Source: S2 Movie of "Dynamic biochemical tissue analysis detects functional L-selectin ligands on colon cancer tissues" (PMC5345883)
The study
The authors perfuse protein-coated microspheres over tissue sections in a parallel plate flow chamber and film whether they tether to or roll on the tissue under shear flow, to test for functional ligands of the adhesion molecule L-selectin. Sections are 5 µm thick, from formalin-fixed, paraffin-embedded human colon.

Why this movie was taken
It uses microspheres coated with human IgG (hIgG) instead of L-selectin, as the control for binding specificity. Microspheres are 10 µm in diameter. Four panels: (A) signet ring cell carcinoma, (B) mucinous adenocarcinoma, (C) papillary adenocarcinoma, (D) noncancerous colon. Greyscale transmitted light (the paper refers to phase contrast for DBTA movies), 10x objective, no fluorescent marker. The printed clock runs from 00:00 to 00:50, read as 50 s (minutes:seconds is inferred). The wall shear stress and flow direction for this movie are not stated, and no scale bar is visible in the frames provided.

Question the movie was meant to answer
How do hIgG-coated microspheres behave as they are perfused over each of the four tissues, and do they interact with the tissue surface?

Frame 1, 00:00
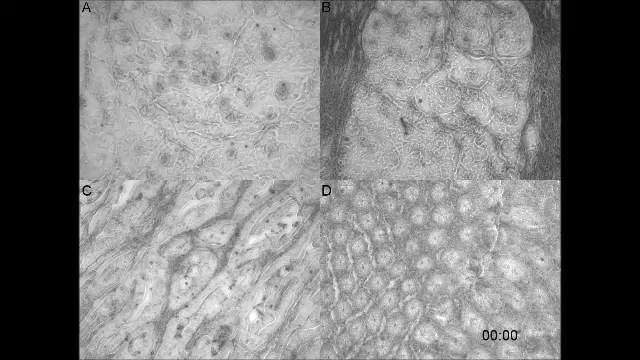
The tissues here are fixed, dead sections, so what can act is the surface chemistry that survives on them: glycans and proteins exposed at the cut face. In the body, leukocyte L-selectin binds sialylated, fucosylated and often sulfated glycans, commonly on mucin-like proteins, through bonds that form and break fast enough for a cell to tether and roll under flow. Colon carcinomas can carry such glycans. Here the beads carry human IgG instead, without the selectin's lectin domain, so any capture would point to nonspecific sticking or IgG binding; if the selectin probe is an Fc fusion, as is common, IgG probably also controls for its Fc part.

The four tissues offer different surfaces. Signet ring carcinoma shows loosely arranged rounded cells without clear glands; mucinous carcinoma forms pale lobules, probably mucin-rich tumor, walled by dense fibrous stroma; papillary carcinoma has elongated epithelial profiles separated by stromal cords. Noncancerous mucosa keeps its regular crypts, cut across as rosettes of cells set in lamina propria.

At the start, I cannot identify any bead as bound. Dark spots, most numerous in the papillary tumor's gland spaces, could be cell debris or settled particles, and only movement relative to the tissue can separate these from perfused beads.

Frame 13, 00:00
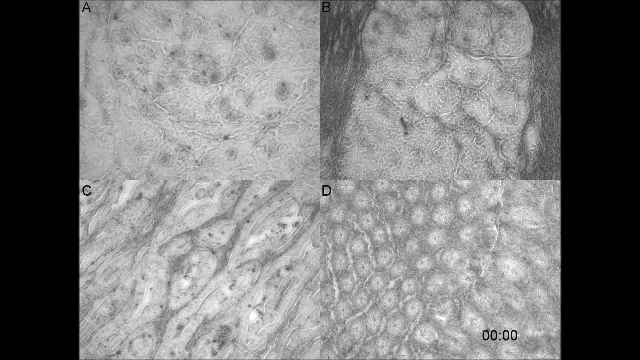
The hIgG beads are being carried over the tissues by the flow without any capture I can see. In the signet ring carcinoma, one bead passes over the loose tumor cells in even steps, travelling about a dozen of its own diameters in 0.4 s. In the papillary carcinoma, one bead passes from a stromal cord onto the neighbouring epithelial nest and another crosses a gland, both without a visible pause at either surface. They move the same way at roughly half that pace, and some beads over normal mucosa are as slow, perhaps because they travel nearer the wall, where fluid is slower, or because shear differs between panels. Isolated spots seen earlier on the mucinous tumor and normal mucosa have also left their places.

The clumps in the papillary gland spaces stay put, so those are probably debris or tissue. Steady motion suggests no lasting bonds, but selectin-mediated rolling can also be fast, so this brief stretch alone cannot exclude fleeting contacts.

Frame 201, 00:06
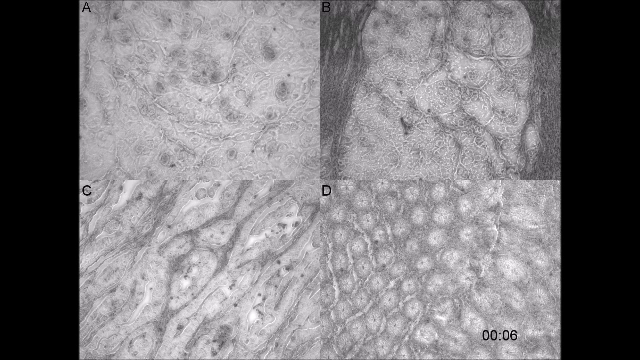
The hIgG beads keep arriving over all four tissues, yet none stops or builds up on any of them across these six seconds. The papillary tumor, the mucinous lobules and the normal crypts share a slow layer of beads that advances at about 15 to 20 bead diameters per second, so a bead that leaves one spot is simply farther downstream, and it needs roughly four seconds to cross the whole view. Beads over the signet ring cells keep an even pace about one and a half times faster. The dark clumps in the papillary gland lumens hold their places, supporting debris or tissue rather than captured beads.

Because beads are being delivered, the lack of accumulation is not simply a lack of supply. Spheres drifting beside a wall are known to translate and rotate with the shear without any bond (PMC4968475), so drag alone explains this steady creep. A bead held by tethers should fall well below the slow layer's pace or move unevenly, and none does so here, although pauses shorter than about 0.3 s could be missed.

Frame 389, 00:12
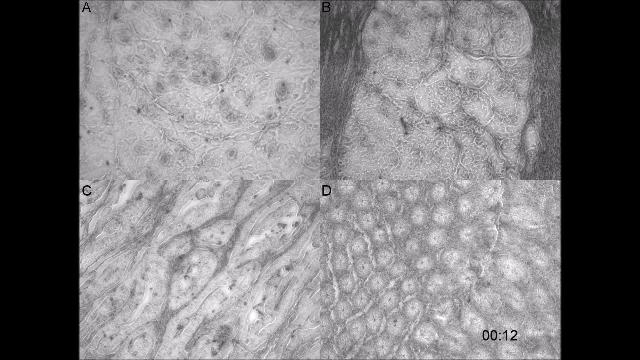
The system has not visibly changed: by 12 s the hIgG beads still pass over all four tissues without accumulating, although they no longer all travel singly. At 10 s a dark body several beads wide, probably an aggregate, crosses the signet ring tumor and is gone within a fraction of a second, and an elongated one crosses normal crypts and lamina propria at a steady pace, faster than the slow layer of single beads. In the papillary carcinoma, a small group of beads passes over the epithelium beside a gland, so even beads arriving close together do not seed a lasting patch. The dark clumps in the papillary lumens persist.

The shared result matters because these surfaces probably differ in exposed mucin, cytoplasm and collagen-rich matrix. None appears sticky enough to hold the IgG coat against flow, which argues against strong nonspecific or Fc-mediated capture here. Fixation and processing may also have weakened any Fc receptors. Single beads keep their own pace from one side of the tissue to the other, so any pause must be very short, but this control alone cannot show whether L-selectin ligands are present.

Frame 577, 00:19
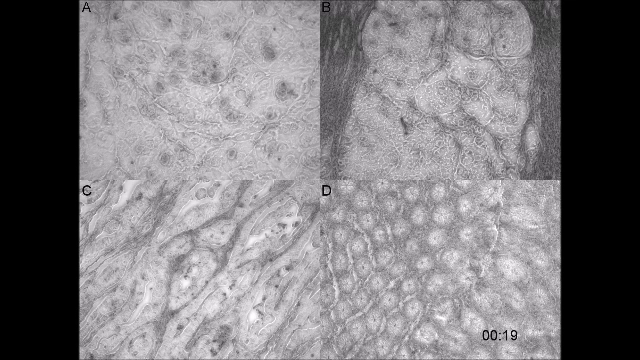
The IgG beads still fail to lodge on any of the four tissues, and aggregates now cross both the signet ring and mucinous tumors. An elongated dark group, probably two or more joined beads, sweeps off the signet ring tissue by 19 s. Another crosses the upper lobules of the mucinous tumor and the septum between them without pausing, and it is still travelling over the far lobule at 19 s. It moves nearly twice as fast as the slow layer of single beads, so it probably reaches higher into the flow. A clump that rides this way touches tissue less than its size suggests, which makes its passage a weak test of adhesion.

At 19 s a dark cluster has also just appeared beside a signet ring cell, and whether it is bound depends on whether it stays. In the papillary tumor and normal crypts, single beads keep moving at an even pace. A few small spots on the signet ring tissue hold position across the interval; they are probably tissue or debris, though an isolated stuck bead would look similar.

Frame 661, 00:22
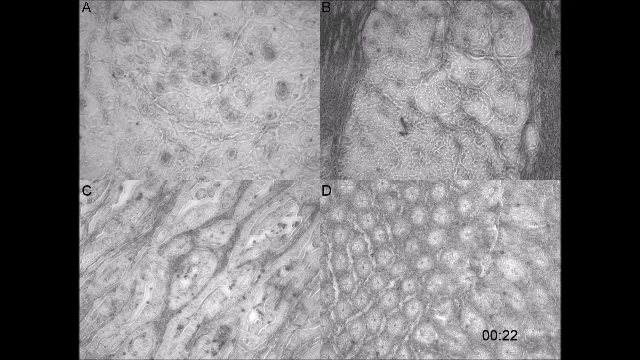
The hIgG beads still do not accumulate, and the two objects left open at 19 s now have answers. The cluster beside the signet ring cell sweeps across the tissue in a fraction of a second and the cell remains, so the cluster was passing material. Over the mucinous tumor, the elongated group runs off the upper lobule onto the fibrous stroma without stopping. A dark rod lower in the same tumor stays fixed through 22 s, so it is more likely a tissue strand, fibre or trapped debris than a row of captured 10 µm beads. At 22 s it looks hooked because a small aggregate, which has just crossed the tumor at roughly 70 bead diameters per second, lies against its end.

In the papillary carcinoma, several beads pass over the epithelium together near 20 s, while the lumen clumps stay. A broad, blurred shadow over its stroma and glands at 22 s is probably a larger aggregate carried above the focal plane, hence not touching tissue. Normal crypts still retain no identifiable beads.

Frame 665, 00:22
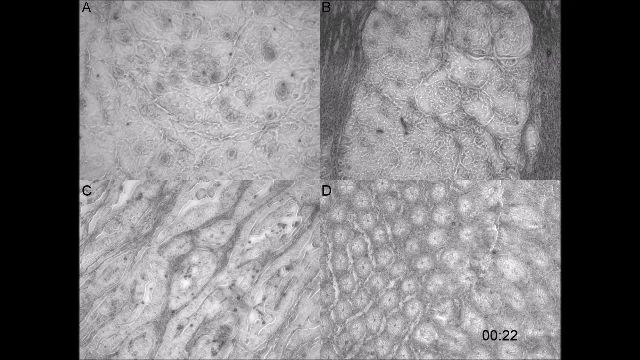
The aggregate and single beads are carried in one direction at very different speeds, as expected when flow is slow at the tissue and faster above it. In the papillary carcinoma, the out-of-focus aggregate crosses stroma and glands by more than twenty bead diameters in about 0.13 s. Sharper beads nearby advance only two or three diameters the same way, roughly ten times slower, so they probably travel close to the tissue. Slower travel alone could reflect either near-wall drag or weak rolling. The lumen clumps stay put, as debris or fixed tissue would.

In the mucinous tumor, the small aggregate that lay against the rod has moved on downstream, and the rod is again a plain straight body, so neither held the other. A dark body over the fibrous stroma at the opposite edge also advances toward the tumor, and two spots newly visible over normal mucosa are not yet shown to bind.

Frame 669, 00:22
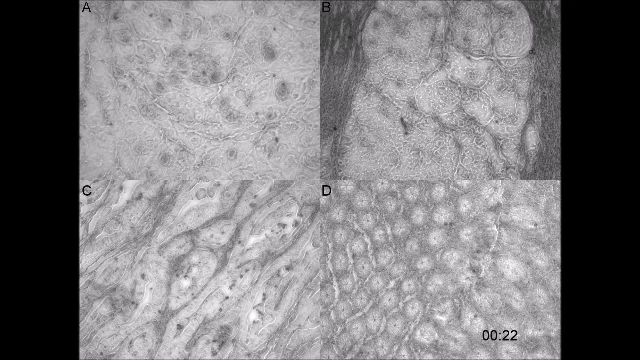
The hIgG coat still forms no bond that interrupts transport, and material leaves the mucinous tumor as freely as it arrives. The small aggregate that passed the anchored rod moves steadily off the tumor onto the fibrous stroma, about ten bead diameters in 0.13 s, while the rod stays put.

A dark body at the opposite stromal edge, a bead or small cluster, advances in even steps toward the tumor boundary at less than half that speed. A bead tethering repeatedly would be expected to move unevenly, so near-wall drag is the simpler explanation, though smooth fast rolling is not excluded.

In the papillary carcinoma, the blurred aggregate sweeps over a gland and clears it, leaving the lumen clumps in place. Nearby sharper beads shift much less in the same direction. Beads over normal mucosa also creep onward, without a clear arrest.

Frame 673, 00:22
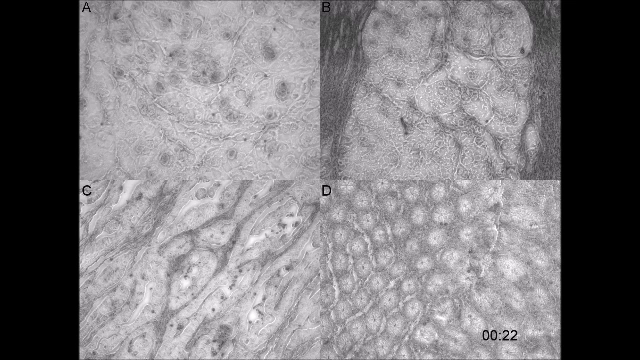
The hIgG beads in the papillary carcinoma move together as a slow layer close to the tissue, and the surface beneath makes little visible difference. At least five sharp beads, some over the stromal cord and others over epithelium or beside glands, each advance about two bead diameters in the same direction in 0.13 s, while the lumen clumps stay fixed. Adhesive rolling should vary with local ligand and between beads, so such similar steps fit near-wall fluid drag better. The blurred aggregate has left the tissue.

In the mucinous tumor, the dark body that was crossing the stromal edge has entered the lobule without losing pace, so neither collagen-rich stroma nor the tumor margin holds it. It stands out better over the paler tumor and looks larger than one bead, so it is probably a small aggregate. The rod remains anchored. The beads over normal mucosa have moved on, so I see no capture there.

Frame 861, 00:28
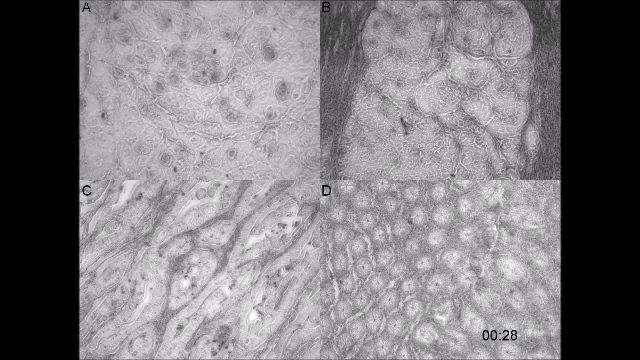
The hIgG coat still gives the tissues nothing that holds, and the aggregate that entered the mucinous tumor simply keeps going. It crosses both upper lobules and the septum between them at about 30 bead diameters per second and has passed by 24 s, so pale tumor and stromal wall alike let it go. The rod outlasts all this passing material, which fits a tissue strand or fibre, or trapped debris.

In the papillary carcinoma, the slow layer of beads does not settle. Its members hold an even pace across stroma, epithelium and glands, and a loose group beside a gland at 26 s is gone by 27 s. A small cluster at a bright gap in the epithelium persists throughout, probably as lodged debris, though trapped beads are possible.

Compact, probably aggregated bodies over the signet ring cells at 28 s are new and untested. Beads over normal mucosa cross the crypts without slowing, so ongoing delivery still yields no visible accumulation.

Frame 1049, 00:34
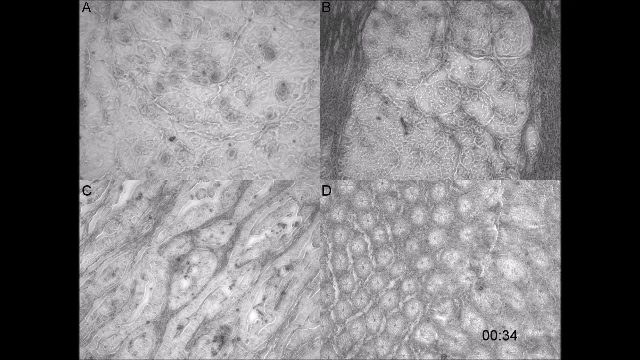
One hIgG bead now behaves unlike all those before it: over the mucinous tumor it loses speed and almost stops. It crosses the tumor with the slow layer, at about 17 bead diameters per second, until 31.4 s. Beside a thin strand near the anchored rod it then slows within half a second, and from about 32.3 to 33.8 s it barely moves. By 34.5 s it has crept forward three diameters and slowed again. Such stop-and-go motion under steady flow is what a few short-lived bonds would produce, so the IgG coat or bare bead surface may be sticking weakly to mucin or matrix. A raised edge could also snag it mechanically, although an earlier bead passed within about a diameter of this place at full pace.

Elsewhere nothing is retained. An aggregate crosses normal crypts in under a second near 29 s, the bodies over the signet ring cells have moved on, and beads in the papillary carcinoma keep their pace while the lumen clumps persist. Probable weak contacts are therefore rare and are not adding up to a bound population.

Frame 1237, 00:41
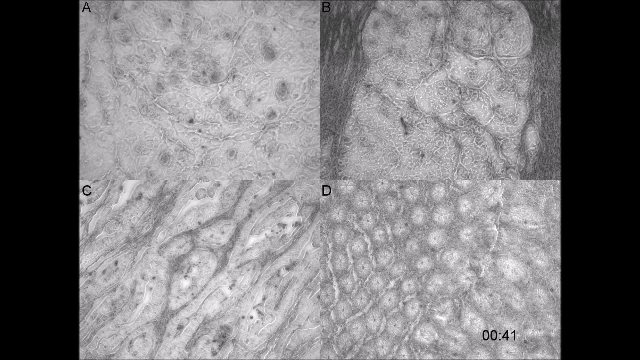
The slowed hIgG bead over the mucinous tumor keeps stopping and starting, then is carried away. It creeps until about 36 s, advances some eight diameters in a second, and halts again near the tumor's stromal edge between about 37.3 and 38.4 s. It then moves off over the stroma and leaves by about 39.2 s, having needed more than seven seconds for a stretch that free beads cross in little over one. The repeated halts suggest bonds or snags that break under drag and re-form, so this is a transient interaction rather than firm capture. Three other beads crossed close to the same points at full speed in this interval, so either this bead was unusually sticky or it met the tissue more closely.

Nothing else is held. The body near the signet ring strand at 34 s sweeps away at once, and the one near the fissure in normal mucosa drifts on. In the papillary carcinoma, an aggregate crosses epithelium, a stromal cord and a gland at the same even pace as single beads between 38 and 40 s. At 41 s, a new body over the signet ring cells and a bead pair in the papillary tumor are untested.

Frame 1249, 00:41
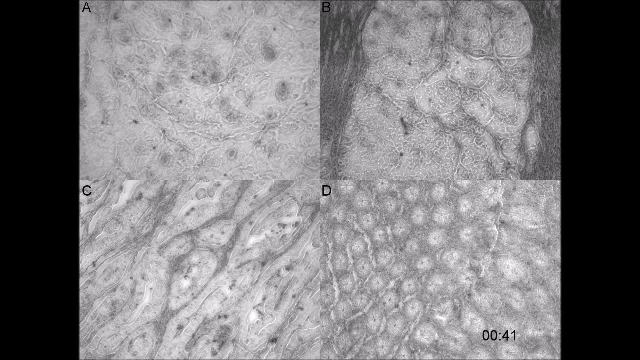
The hIgG beads and aggregates keep drifting over the tissue without a visible stop, and the body left open over the signet ring cells at 41 s is now answered. It travels about sixteen bead diameters along the strand in 0.4 s, so it is passing rather than bound.

In the mucinous tumor, a lobed body advances about five bead diameters in nearly even steps and changes from ragged to compact. It is probably a small aggregate tumbling in the shear, and unlike the bead that halted earlier it shows no hesitation. The anchored rod stays put.

Over normal mucosa, several beads cross crypts and lamina propria steadily in the same direction. One briefly overlies a crypt centre and moves off, so the exposed epithelium does not hold it; another is just reaching the fissure. In the papillary carcinoma, the bead pair moves on from the bright gap still together, so it was passing too, while the lumen clumps remain.

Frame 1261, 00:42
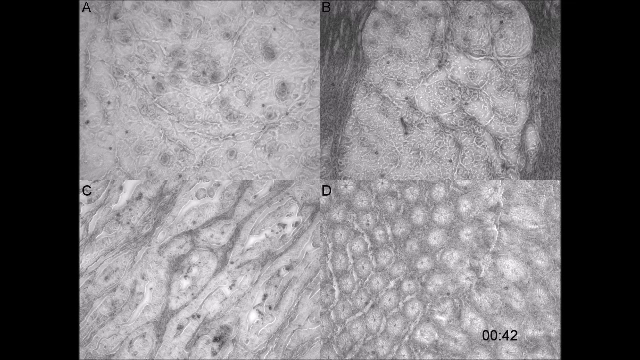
The hIgG beads over the papillary carcinoma keep travelling as a near-wall layer. The bead pair from the bright gap and two single beads cross epithelium in the same direction, each covering roughly eight bead diameters in 0.4 s with no visible stop. The pair stays together and moves about as fast as the singles, so a second bead's contact area adds no detectable holding.

One single bead has just reached the stationary spot beside that gap. Whether it lodges there is open, and lodging could be mechanical. The lumen clumps stay put.

In the signet ring tumor, the dark body leaves the strand and travels at least ten diameters, faster than the papillary beads. Over the mucinous tumor, beads advance past the anchored rod's level without arrest, as expected if the earlier stop-and-go bead was an exception. The bead near the fissure in normal mucosa is no longer clearly evident, giving no sign of capture.

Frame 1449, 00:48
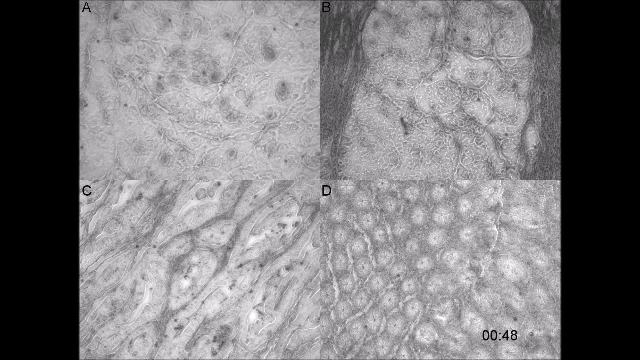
The hIgG beads continue to travel without holding on, and two of them in the papillary carcinoma can be followed for more than two seconds. They move one behind the other from the epithelium across a stromal septum to a stromal cord, at about 16 bead diameters per second, keeping almost the same spacing throughout. Two beads adhering independently would probably drift apart or hesitate, so near-wall drag fits better. A compact aggregate over epithelium at 46 s is carried downstream in the same even way, so neither single beads nor clumps are retained.

The bead that had reached the bright gap is no longer distinct at 48 s, while the stationary cluster and lumen clumps stay, so I see no clear lodging. In the mucinous tumor, a dark body at 44 s clears by 45 s past the fixed rod, and no second bead repeats the earlier stop-and-go passage. Beads over signet ring cells have been replaced, and spots newly seen over normal mucosa are untested.

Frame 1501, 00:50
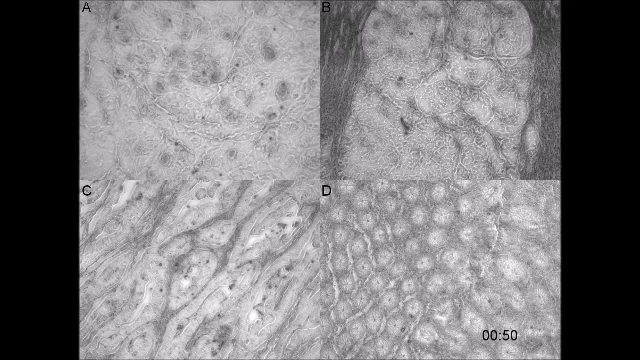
The hIgG beads end the movie as they began, carried by the fluid without any sign of holding to the tissue. One of the spots left untested over normal mucosa can be followed across several crypts and the lamina propria between them. It moves in nearly equal steps, so neither epithelium nor matrix detectably slows it. A bead over the signet ring cells also keeps an even pace. In the papillary carcinoma and over normal mucosa, beads go the same way at little more than half that speed. A larger body, probably an aggregate, crosses the mucinous lobules faster still, likely higher in the flow.

The anchored rod, the lumen clumps and the cluster beside the papillary bright gap outlast this traffic, as tissue or debris would. After 50 s, with one stop-and-go bead over the mucinous tumor as the clear exception, nonspecific or IgG-mediated adhesion appears too weak to retain beads. Frequent rolling or capture of L-selectin beads under matched shear would therefore be hard to attribute to it, although pauses shorter than about 0.3 s could be missed here.

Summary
In these fixed sections only surviving surface chemistry can act, so a bead's fate depends on drag versus any bonds its IgG coat makes with exposed mucin, cells or matrix. Drag prevailed almost throughout. From 00:00, beads crossed all four tissues, and continued delivery produced no build-up. Over mucinous tumor, papillary tumor and normal mucosa a slow layer moved at about 15 to 20 bead diameters per second, in similar steps across stroma and epithelium; over signet ring tumor the layer was faster. Aggregates also crossed, usually faster than single beads, and at 22 s a blurred one over papillary tumor moved about ten times faster than beads near the tissue. This fits slower flow near the wall better than rolling on local ligands. The exception came over the mucinous tumor: from 31.4 s one bead slowed, barely moved for about 1.5 s, crept and paused again, and left by about 39 s. At 50 s no bound population had formed. The mucinous tumor's rod and the papillary lumen clumps, both present from the start, stayed fixed, probably as tissue or debris.

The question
The hIgG beads pass over all four tissues with the flow, and none is lastingly captured. Of more than 500 single-bead passages followed, one clearly interacted, over the mucinous tumor between 31 and 39 s, by transient sticking or by snagging on a strand. Pauses shorter than about 0.3 s and smooth fast rolling are not excluded, and a few fixed spots could be stuck beads. As a control it supports specificity. In the same study's L-selectin movie, beads over normal mucosa move at the same median pace, which suggests similar flow there. Yet at least 36 of 84 passages followed over signet ring tumor, 45 of 142 over papillary tumor and 8 of 95 over mucinous tumor fell to a slow crawl for most of a second or longer, against 1 of 104 over normal mucosa.

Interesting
1. One bead moved stop-and-go over the mucinous tumor for more than seven seconds, while four others passed close to the same points unslowed. A few weak bonds, an unusually sticky bead or a raised strand could explain it. I am confident it slowed, not why. Repeat with an inert coat and with Fc blocked, and map section height.

2. The slow layer over signet ring tumor moved at about one and a half times the speed of the other three. Shear may differ between recordings, or the section surface may differ. I am confident of the difference, not its cause. Tracking beads against calculated near-wall velocity, on bare glass beside each tissue, would test this.

3. Probable bead aggregates appeared repeatedly, clearly by 10 s. The IgG coat may self-associate, or shed mucin may bridge beads; both are guesses. Compare bead suspensions before and after perfusion, over bare glass and over tissue.

4. Over papillary carcinoma, some faint specks smaller than the beads drifted much more slowly than the bead layer. They are probably small debris very near the wall, where flow is slowest. Fluorescent beads would separate them from bead traffic.

